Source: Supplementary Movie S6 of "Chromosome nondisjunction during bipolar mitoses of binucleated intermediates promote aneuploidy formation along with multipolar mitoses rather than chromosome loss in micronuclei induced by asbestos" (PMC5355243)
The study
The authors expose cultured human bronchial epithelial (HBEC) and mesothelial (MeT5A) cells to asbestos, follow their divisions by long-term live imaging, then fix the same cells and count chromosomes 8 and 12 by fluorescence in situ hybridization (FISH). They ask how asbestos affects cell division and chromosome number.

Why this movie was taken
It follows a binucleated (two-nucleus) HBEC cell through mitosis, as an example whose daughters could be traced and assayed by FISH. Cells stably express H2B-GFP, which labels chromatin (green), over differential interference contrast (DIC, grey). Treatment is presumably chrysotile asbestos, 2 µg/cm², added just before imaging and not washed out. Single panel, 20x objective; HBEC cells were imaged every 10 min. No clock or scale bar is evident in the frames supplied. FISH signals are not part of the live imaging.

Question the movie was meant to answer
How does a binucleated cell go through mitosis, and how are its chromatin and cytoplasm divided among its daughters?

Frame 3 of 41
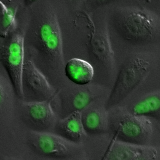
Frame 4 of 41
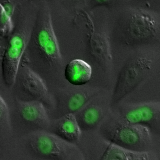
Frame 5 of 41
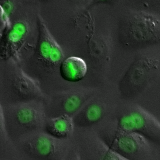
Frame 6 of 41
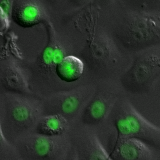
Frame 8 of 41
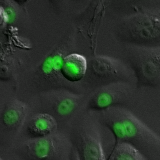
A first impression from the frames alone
About three hours in mitosis with small chromatin pieces repeatedly visible off the plate on both sides. Frames show condensed, unseparated chromatin from frame 3 to 20. Specks lie off the bar in frame 5, intermittently in 12-18, and on the opposite flank in 20, just before anaphase. Established knowledge: one unattached kinetochore can hold the checkpoint, whereas acentric fragments cannot signal. Inference: either a few chromosomes never congress and the cell eventually leaves mitosis despite them, or the specks are fragments and the delay has another cause. Anaphase starting one frame after a visible speck makes exit with an unaligned chromosome a real possibility.

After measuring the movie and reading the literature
Stray chromosome-sized specks off the plate before division
In one two-nucleus cell that spent about three hours in mitosis, faint chromosome-sized DNA specks lay on both sides of the main chromosome plate until just before it divided into two daughters with unequal numbers of chromosome 8.

Not tested, and needed: centromere, spindle and checkpoint markers, z-stacks, and untreated binucleate cells. Everything below concerns one cell.

When a cell with two nuclei divides, all its chromosomes should reach one plate before separation. In this chrysotile movie they apparently do not. The cell condenses its chromatin in frame 3, passes from a three-armed figure to a bar, and separates in frame 21. The authors' stamps on these images run from 00:10 to 03:10, so mitosis lasted about three hours. The five other divisions they illustrate, three of them binucleate, take about 20-60 minutes; they are chosen examples, not matched controls.

The specks are real. With the grey image removed and the halo modelled, off-plate spots exceed the 99th percentile of 139 interphase nucleus-frames in nine of nineteen frames, seven of them clear of the plate and before anaphase. Frames 5, 17 and 19 show weaker specks below that level. Artificial spots of known brightness put each speck at about 0.4-1.3% of the chromatin, around one chromosome of a tetraploid cell. All eight in frames 12-20 lie near the line perpendicular to the plate, 7-10 pixels from its centre, four on each side. One mononucleated division, three frames, gives none; the other four movies are too compressed to test.

Size and position favour whole chromosomes near the poles over fragments, but the poles were not imaged and a large fragment would be as bright. A speck is present in frame 20, one frame before anaphase, and one lies beyond the lower mass in frame 21. Exit with an unaligned chromosome is likely, not proved. Detection is intermittent, so a chromosome that continuously holds the checkpoint is not shown.

FISH of these daughters shows chromosome 8 split six to two, the upper cell gaining. Two undivided copies going to the upper pole would give this. The evidence tying specks to that error is weak: they are equally frequent on both sides, the last are on the losing side, and the upper daughter's extra signal drifts from about zero to 15%.

The paper prints the times and the nondisjunction but does not mention delay or misaligned chromatin. Misalignment, delay, exit and missegregation are already established in RPE-1 cells (PMC9066052). This is a new instance of a known kind; the cause of the delay (tetraploidy, extra centrosomes, fibres or light) is unresolved. The cheapest test is to time mitosis and score specks in the authors' 219 chrysotile and 145 cytochalasin B bipolar divisions with FISH outcome.

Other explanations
1. Acentric fragments, delay from another cause (about 0.18). For: the source paper says several studies found asbestos micronuclei contain fragments rather than whole chromosomes; size cannot exclude a large fragment. Against: position near the axis on both flanks, no later micronucleus.
2. Bi-oriented chromosomes oscillating, or arms/plate edges out of focus (about 0.14). For: widefield, one plane, the plate tips (f9-10 broad), detection is intermittent. Against: 7-10 px from plate centre with a clear gap, compact; not found in the one usable control division.
3. Non-chromosomal GFP aggregate or autofluorescent vesicle gathered near the poles (about 0.06). Against: nothing above the null in frames 1-2 of the same cell (zmax 6.5, 3.5).
4. Noise or encoding (about 0.02). Against: null, injection and recurrence.
Causes of the DELAY, not separated: tetraploidy with extra-centrosome clustering (three-armed f3-4 figure becoming a bar fits), asbestos on the spindle, phototoxicity. Tetraploidy alone is weakened, not excluded, by three other binucleate cells dividing in about 1 h (Figs 1A-c, 1A-d, 2A-a), which are selected examples.

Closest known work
Nearest opened: PMC9066052 (passages). RPE-1 cells with misaligned, ensheathed chromosomes have median NEB-anaphase 66 vs 27 min, then enter anaphase after a long delay and missegregate. Same sequence; differs in diploid cells, CENP-E inhibition, no asbestos. What is left as new is only one instance: off-plate specks in a 3 h mitosis of a chrysotile-exposed binucleate cell whose daughters have known FISH counts.
PMC4891019 (passages opened): chrysotile, binucleate cells, multipolar mitosis, including a binucleate cell about 1 h in metaphase; no polar chromosomes in the passages seen.
PMC7250578 (passages opened): new tetraploid cells divide bipolarly by clustering centrosomes.
PMC3208627 (passages opened): p53-dependent centrosome clustering in tetraploid cells.
Abstracts only: PMC9101661, polar chromosomes are delayed in alignment and error-prone; PMC6359495, delayed alignment raises missegregation; PMC10620154, light prolongs mitosis and delays alignment.

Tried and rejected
A first peak finder also picked texture inside the neighbouring nucleus in f6-9, discarded, and missed faint specks. A z>5 cut is useless (131 of 139 null nucleus-frames exceed it), so only values above the 99th percentile count as evidence. Rejected causes: duplicated frames (none), chroma noise (red equals blue), DIC highlight leakage (clipping makes dark arcs, not bright dots). An apparent excess of specks on the upper, chromosome-8-gaining side did not hold: above-null specks are 4:4. Injection shows a 0.5% speck at the tested place could fall below the threshold in f9, f10 and f19 (z 5.7-9.9), so absence in those frames is weak evidence. A check failed (missing library).

